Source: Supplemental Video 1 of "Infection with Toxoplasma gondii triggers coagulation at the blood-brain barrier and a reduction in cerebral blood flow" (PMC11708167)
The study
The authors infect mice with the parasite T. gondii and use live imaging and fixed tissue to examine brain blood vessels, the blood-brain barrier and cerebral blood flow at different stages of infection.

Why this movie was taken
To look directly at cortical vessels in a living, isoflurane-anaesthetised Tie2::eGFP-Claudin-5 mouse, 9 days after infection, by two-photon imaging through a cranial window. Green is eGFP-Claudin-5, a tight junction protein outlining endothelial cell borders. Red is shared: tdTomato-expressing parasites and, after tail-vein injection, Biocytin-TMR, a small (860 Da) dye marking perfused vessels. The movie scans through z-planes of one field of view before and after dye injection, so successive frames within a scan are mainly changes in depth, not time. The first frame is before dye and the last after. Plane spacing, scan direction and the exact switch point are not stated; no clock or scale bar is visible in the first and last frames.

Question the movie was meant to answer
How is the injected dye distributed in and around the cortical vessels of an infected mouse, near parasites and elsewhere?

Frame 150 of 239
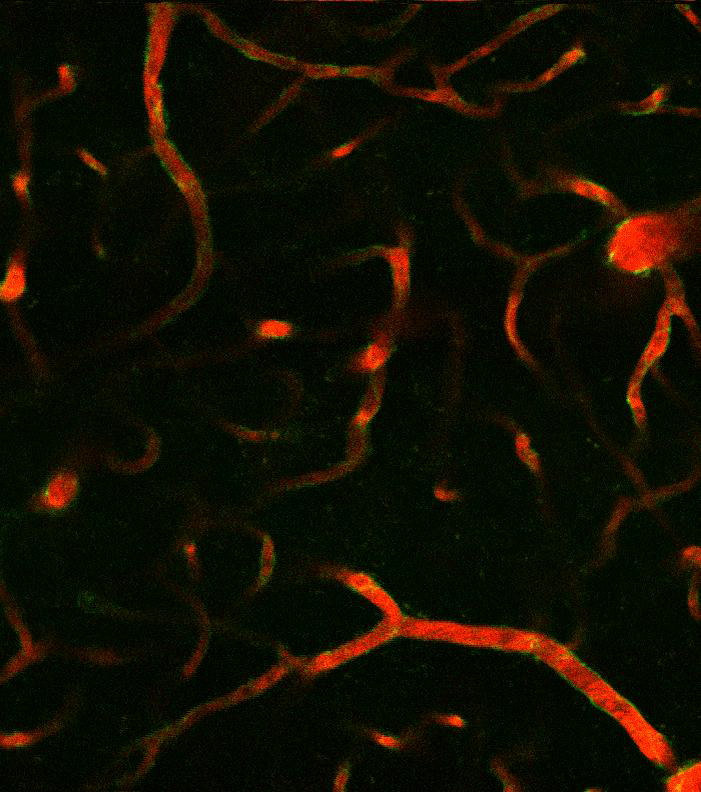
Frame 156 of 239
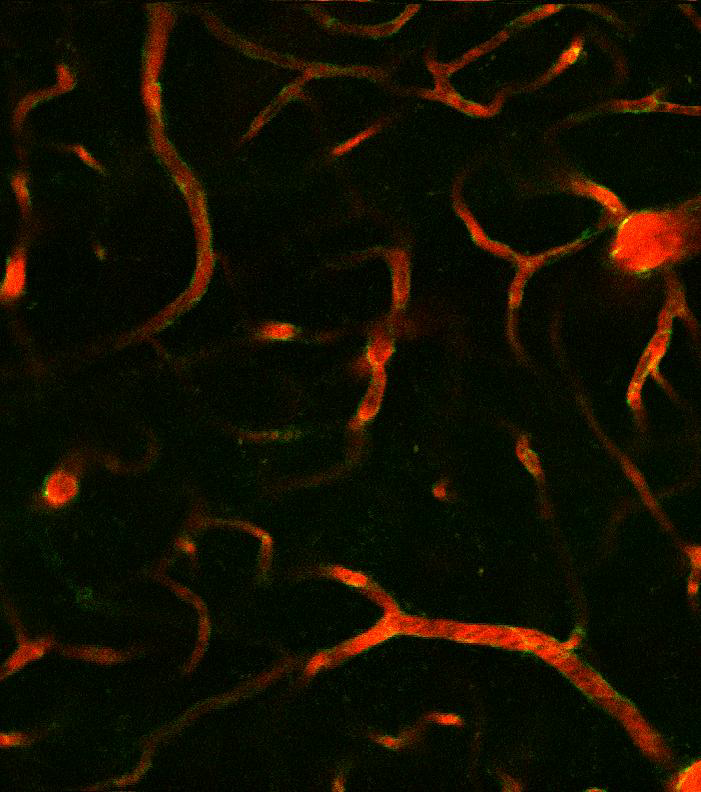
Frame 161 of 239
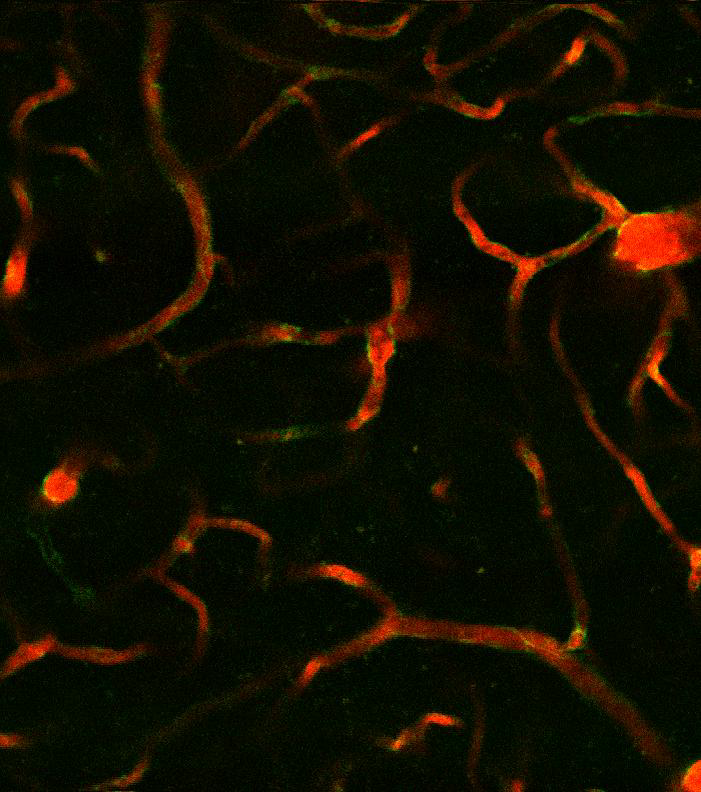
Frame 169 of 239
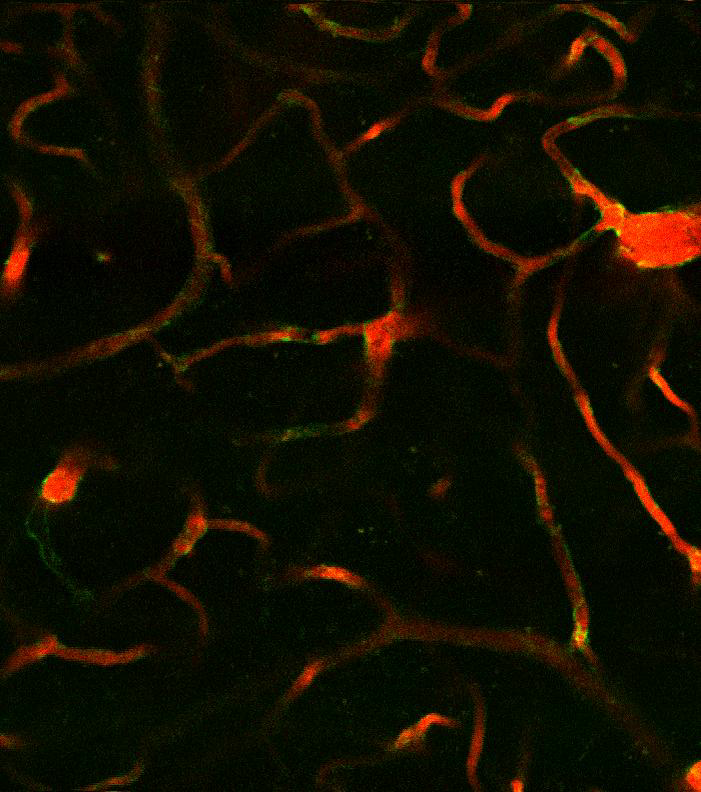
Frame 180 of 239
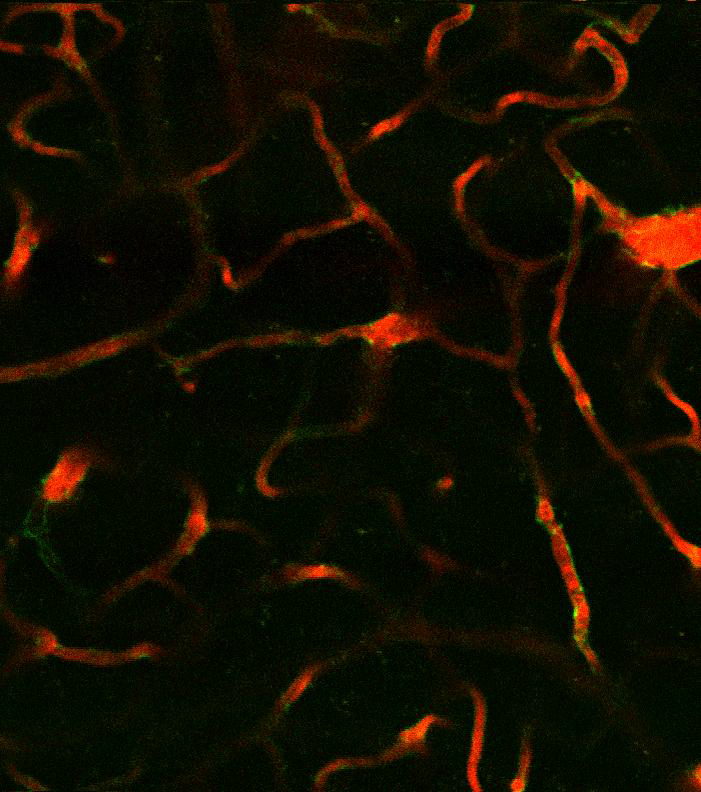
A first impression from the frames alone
Dye-sparse, Claudin-5-bordered segment coincides with the candidate parasite row on two passes. Seen: the row visible before dye (about frames 7-50) returns at the same site in frames 150-169 and 202-239. The stretch beside it stays mostly Claudin-5 signal, while connected lumens at both ends fill with Biocytin-TMR, and no halo surrounds it. Known: infected leukocytes can lodge in cortical capillaries (PMC11997185, cited in the notes). Inference: a parasite-bearing or arrested cell may narrow or plug this capillary, so the local effect would be lost plasma entry without gross leak. An oblique wall or very thin lumen is less likely because the pattern repeats on both passes, but it is not excluded.

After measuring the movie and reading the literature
Capillary holding parasites fails to fill with dye
In one infected mouse brain, the one short capillary stretch that holds a row of parasites stays almost free of injected dye while the vessels joined to it fill, as the source paper already reports and marks.

The first reader saw something real, but the paper says it first. Before dye, a row of red puncta lies inside a short capillary in mid-field. After Biocytin-TMR arrives, the vessels at both ends fill and most of that capillary stays green. This is one row, in one field of one mouse, seen on two of two post-dye passes.

In matched planes, red in the segment gains about 6 grey levels above local tissue, against about 83 and 33 in the vessels at its ends, with Claudin-5 unchanged. Dye gain relative to Claudin-5 is 0.37 in the segment and 0.06 on the right part of the row, against 3.2 to 16.1 in nine of nine filled vessels. The puncta keep their pattern (correlation about 0.98) except at the left end, where a dye-filled vessel overlaps them. The segment comes into focus inside the scan, so a missed plane or oblique wall is unlikely.

What is not shown is cause. With a cut chosen without reference to the target, the field has a second dye-poor site at lower left, and a looser cut adds a third, neither with a row of parasites. Dye exclusion is therefore not specific to parasites here. The dye edge on the right is graded over about 25 pixels rather than sharp, which fits partial entry or a stalled vessel as well as a plug. No marker of leukocytes, platelets, fibrin or flow is present, and there is no uninfected movie. The Claudin-5 signal is not thin, which argues against constriction, but it is only a blurred measure of width.

The best reading is material in the lumen linked to the parasites, about 60%. Coincidence with scattered clotting is the main rival.

The paper states that the vessel next to the lysed parasites was not perfused, without dye leak, and cites this video. Fig. 2F puts an arrowhead on this segment and an arrow on the lower-left one; Fig. 2B-E shows the vacuole arriving and dispersing in place. Fig. 3 shows platelets and fibrin in vessels, and Fig. 7 draws a clot. Arrest of infected leukocytes in cortical capillaries is also published.

What remains is small: numbers for the deficit, and its overlap with part of the row. I score it low.

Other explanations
1. Coincidence with distributed clotting or occlusion in infected cortex; about 22%. For: lower-left site without a row, gain/Claudin-5 0.08-0.09; Fig. 3 shows CD41 and fibrin in many vessels and the text says often without parasites. Against: direct overlap of row and deficit.
2. Flow stall or cell-packed lumen in a link between two perfused vessels, with no solid plug; about 13%. For: topology, graded right edge. Against: a small dye should diffuse in unless excluded; but the movie has no clock, so elapsed time is unknown.
3. Narrowed lumen; about 4%. Against: Claudin-5 width. This is a blurred wall signal, not a lumen width, so it is only moderate evidence.
4. Depth, oblique-wall or display artefact; about 1%. Against: in-focus plane lies inside the scan, neighbours fill in the same planes, green is unchanged.

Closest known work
Nearest: PMC11708167, the source (opened). Same segment, same movie, same reading of apparent occlusion without leak. Left as new: only the measurement, and that the deficit overlaps the right part of the row as well as the stretch beside it.
PMC11997185 (opened at passages): parasitised leukocytes sequester in cortical capillaries and parasites egress there. Same compartment; no dye-free lumen in the passages read.
PMC8700292 (opened at passages): parasites localise to cortical capillaries with little early permeability change; no plugging in the passages read.
PMC5515940 (opened at passages): adhesion of infected leukocytes triggers egress; not brain perfusion.
PMC11710454 (abstract only): about 2% of cortical capillaries stalled by neutrophils in an Alzheimer mouse model; no infection.

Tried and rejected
Oblique wall or missed plane: rejected, the in-focus plane is inside the scan.
Parasite-specific dye exclusion: rejected, 1 or 2 other dye-poor sites lack a row.
Sharp dye edge at both ends: my first impression, withdrawn; the right edge is graded over about 25 px.
Narrow lumen: first judged from one comparison vessel, then from 9; not narrowed, but the lower-left site is narrower in one piece (6.0 px).
Slow filling: no increase beyond 18.8 to 20.3 at matched planes; the neighbours rose similarly in proportion.
The earlier 0.8 percentile ranking picked its cut from the target, so the independent cut in a check replaces it.
Two comparison lines in a check (mid340, c600) missed their vessel (green peak 3-4) and were excluded. The first projection script failed with an index error and was rerun.

